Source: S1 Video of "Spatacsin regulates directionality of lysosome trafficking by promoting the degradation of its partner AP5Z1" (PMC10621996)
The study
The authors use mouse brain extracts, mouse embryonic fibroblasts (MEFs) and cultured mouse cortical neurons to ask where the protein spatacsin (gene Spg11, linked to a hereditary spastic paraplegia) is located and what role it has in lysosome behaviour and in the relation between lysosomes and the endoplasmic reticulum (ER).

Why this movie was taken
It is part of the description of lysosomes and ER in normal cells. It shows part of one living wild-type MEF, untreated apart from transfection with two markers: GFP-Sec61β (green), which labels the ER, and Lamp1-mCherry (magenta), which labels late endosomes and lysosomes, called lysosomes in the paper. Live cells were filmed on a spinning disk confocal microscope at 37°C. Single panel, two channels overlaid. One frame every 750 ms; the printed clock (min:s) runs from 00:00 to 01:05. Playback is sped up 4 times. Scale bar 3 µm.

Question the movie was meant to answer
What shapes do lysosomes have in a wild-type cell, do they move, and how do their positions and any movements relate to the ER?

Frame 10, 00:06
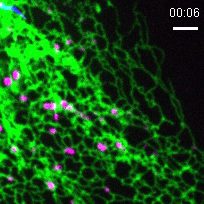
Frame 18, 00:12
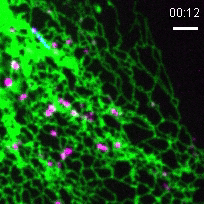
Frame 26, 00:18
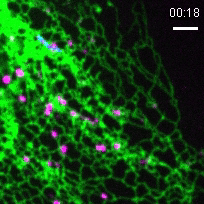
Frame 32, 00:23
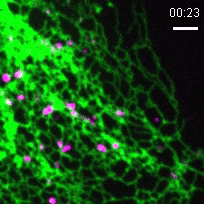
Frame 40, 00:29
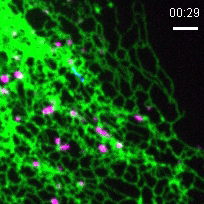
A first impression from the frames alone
A tubular lysosome crosses the whole field in one net direction, thin part leading and round body trailing. Seen: the structure enters from the interior at about 00:02, keeps roughly a 3 µm length, and leaves at the opposite side by about 01:04, a path of roughly 30 µm judged from the scale bar. It pauses, creeps back by about 1 µm at most, but never makes a long reversal. The round Lamp1 body stays at the rear on the early runs. Round lysosomes in the same cell run both ways and one reverses within a frame. Its route follows the boundary between dense ER and the thin net for much of the way. Known: kinesin and dynein often compete on lysosomes. Inference: tubular shape may go with a polarised motor set at the leading tip, or the tubule may be on an unusually long, uninterrupted microtubule. It also survives for a minute without visible fission or retraction.

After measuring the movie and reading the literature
One tubular lysosome crosses the field without reversing
One worm-shaped lysosome in a normal mouse cell really does travel about 33 µm one way in a minute of pauses and dashes with its bright blob at the back, but in a second normal cell such lysosomes run both inward and outward and turn round about as often as round ones, so the trip looks like ordinary motor transport.

What could not be tested comes first. No movie has a microtubule or motor marker, so direction along microtubules, pulling at the tip and a polarised motor set remain untested. The test that could be run, whether tubules reverse less than round lysosomes, came out against a special rule.

The observation itself is real, for one tubule in one cell. The blue paint lies on true Lamp1 signal: the red channel shows a thin line with a bulb, and unpainted Fig 2E appears to show the second half of the same run. The kymograph is one staircase, 33 µm net in 58.5 s, with no tip backtrack above 1.6 µm. Drift is under one pixel and no frames repeat. Where no other lysosome overlaps and the tubule is moving forward, the bulb is behind in at least 21 of 22 frames. ER is denser on the inner flank in 73 of 78 frames.

Three limits apply. Mask-centroid scoring gives 16 small reversals in 45 fast steps, no lower than other bodies in the field (108 of 290), so the absence of reversal concerns long movements only. Two of three long stalls begin when the tip meets a parked lysosome, which may be coincidence. In the last of these the tubule and lysosome merge optically for about 14 s; the lysosome gains no signal and the tubule is about a quarter dimmer, so passing by is simplest but brief fusion is not excluded.

In S2, a second wild-type cell, long tubule runs repeat: 8 above 10 µm net, against at most 6.7 µm in shuffled frames. But runs split 14 outward and 17 inward, and tubules reverse in 43 of 168 fast-step pairs against 253 of 819 for round lysosomes, a difference within sampling error. The thin end leads in 20 tracks against 12, also possibly chance. S3, the knockout, has too few tubules to test. In the main movie a round lysosome follows the same route within seconds.

The best explanation is ordinary stop-and-go motor transport. The paper already shows tubular lysosomes moving along the ER and faster than round ones, and its Fig 8J draws opposite motors at the two ends of an elongated lysosome. A review reports tubular lysosomes moving both ways, mainly toward plus ends, in immune cells. What is left is a description of one organelle: trailing bulb and stalls at parked lysosomes. Interest is low.

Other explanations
(1) Highlight stitched from different structures: about 0.05 for frames 7-56 (continuous raw signal); about 0.15 that the tubule leaving the frame 57-77 overlap is not simply the one that entered. (2) Brief fusion with the parked lysosome and re-emergence: about 0.15. For: merged for about 14 s, tubule about 25% dimmer after. Against: the parked lysosome gains no signal and both come out; passing by with focus or threshold loss suffices. (3) A polarised motor set that makes tubules, as a class, one-way: about 0.05. Against: S2 direction split 14/17 and reversal rate like round lysosomes; the thin end leads in 20 tracks and the bright end in 12, p = 0.22. A polarised motor set on this one tubule is untested; the paper draws such a model (Fig 8J). (4) One unusually long uninterrupted microtubule: about 0.2, cannot be told; bends and three stalls equally fit changing tracks. (5) Carried by bulk ER movement: about 0.03; ER shift is under 1 px while the tubule moves 33 µm. Co-moving single ER tubules were not measured. Rivals 1, 2 and 4 are not exclusive of the best explanation.

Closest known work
Nearest: PMC10621996 itself (opened): Fig 2E shows this run and Fig 8J the polarised-motor model; it does not score reversal or leading end. PMC9130654 (opened, passages): review stating that tubular lysosomes of immune cells move bidirectionally on microtubules, mainly toward plus ends by EB1 tracking, with kinesin-1 and dynein; differs in cell type, activation and extended networks. PMC12459091 (opened, passages): tubules on damaged lysosomes extend toward plus ends and retract through dynein; differs in being rooted on a parent. PMC4637876 (not opened; abstract): fast dynamic tubules in NIH3T3 after liposome uptake. PMC8316374, PMC8302662 (not opened; abstracts): ER contacts restrict or support lysosome motility. Left as new: only a description, for one tubule, that the bulb trails and that two of three stalls start at parked lysosomes. Seven title/abstract searches found no paper scoring this; that is a weak negative.

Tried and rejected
Highlight as artefact: rejected by the red channel and unpainted Fig 2E. Drift or repeated frames: rejected. Lower reversal in tubules than round lysosomes: not found in S2 (26% vs 31%) nor, with noisy masks, in the main movie (16/45 vs 108/290). Outward bias in S2: none, 14 vs 17; the Lamp1 cloud centroid served as cell centre, rough because the cell is cut off. Thin end leading in S2: 20 vs 12 tracks, not significant; the 114 vs 62 step counts are not independent. Signal transfer to the parked lysosome: no gain seen, small transfer not excluded. Link quality: shuffling gives at most 6.7 µm net against 18.6 µm real, but 38-50 short tracks survive shuffling against 82 real, so short tracks and reversal counts contain false links; thumbnails of the six longest tracks did not verify every link. The straightness values in a check carry a unit error and are not used. Whether tubules stall at parked lysosomes more often than chance was not tested.

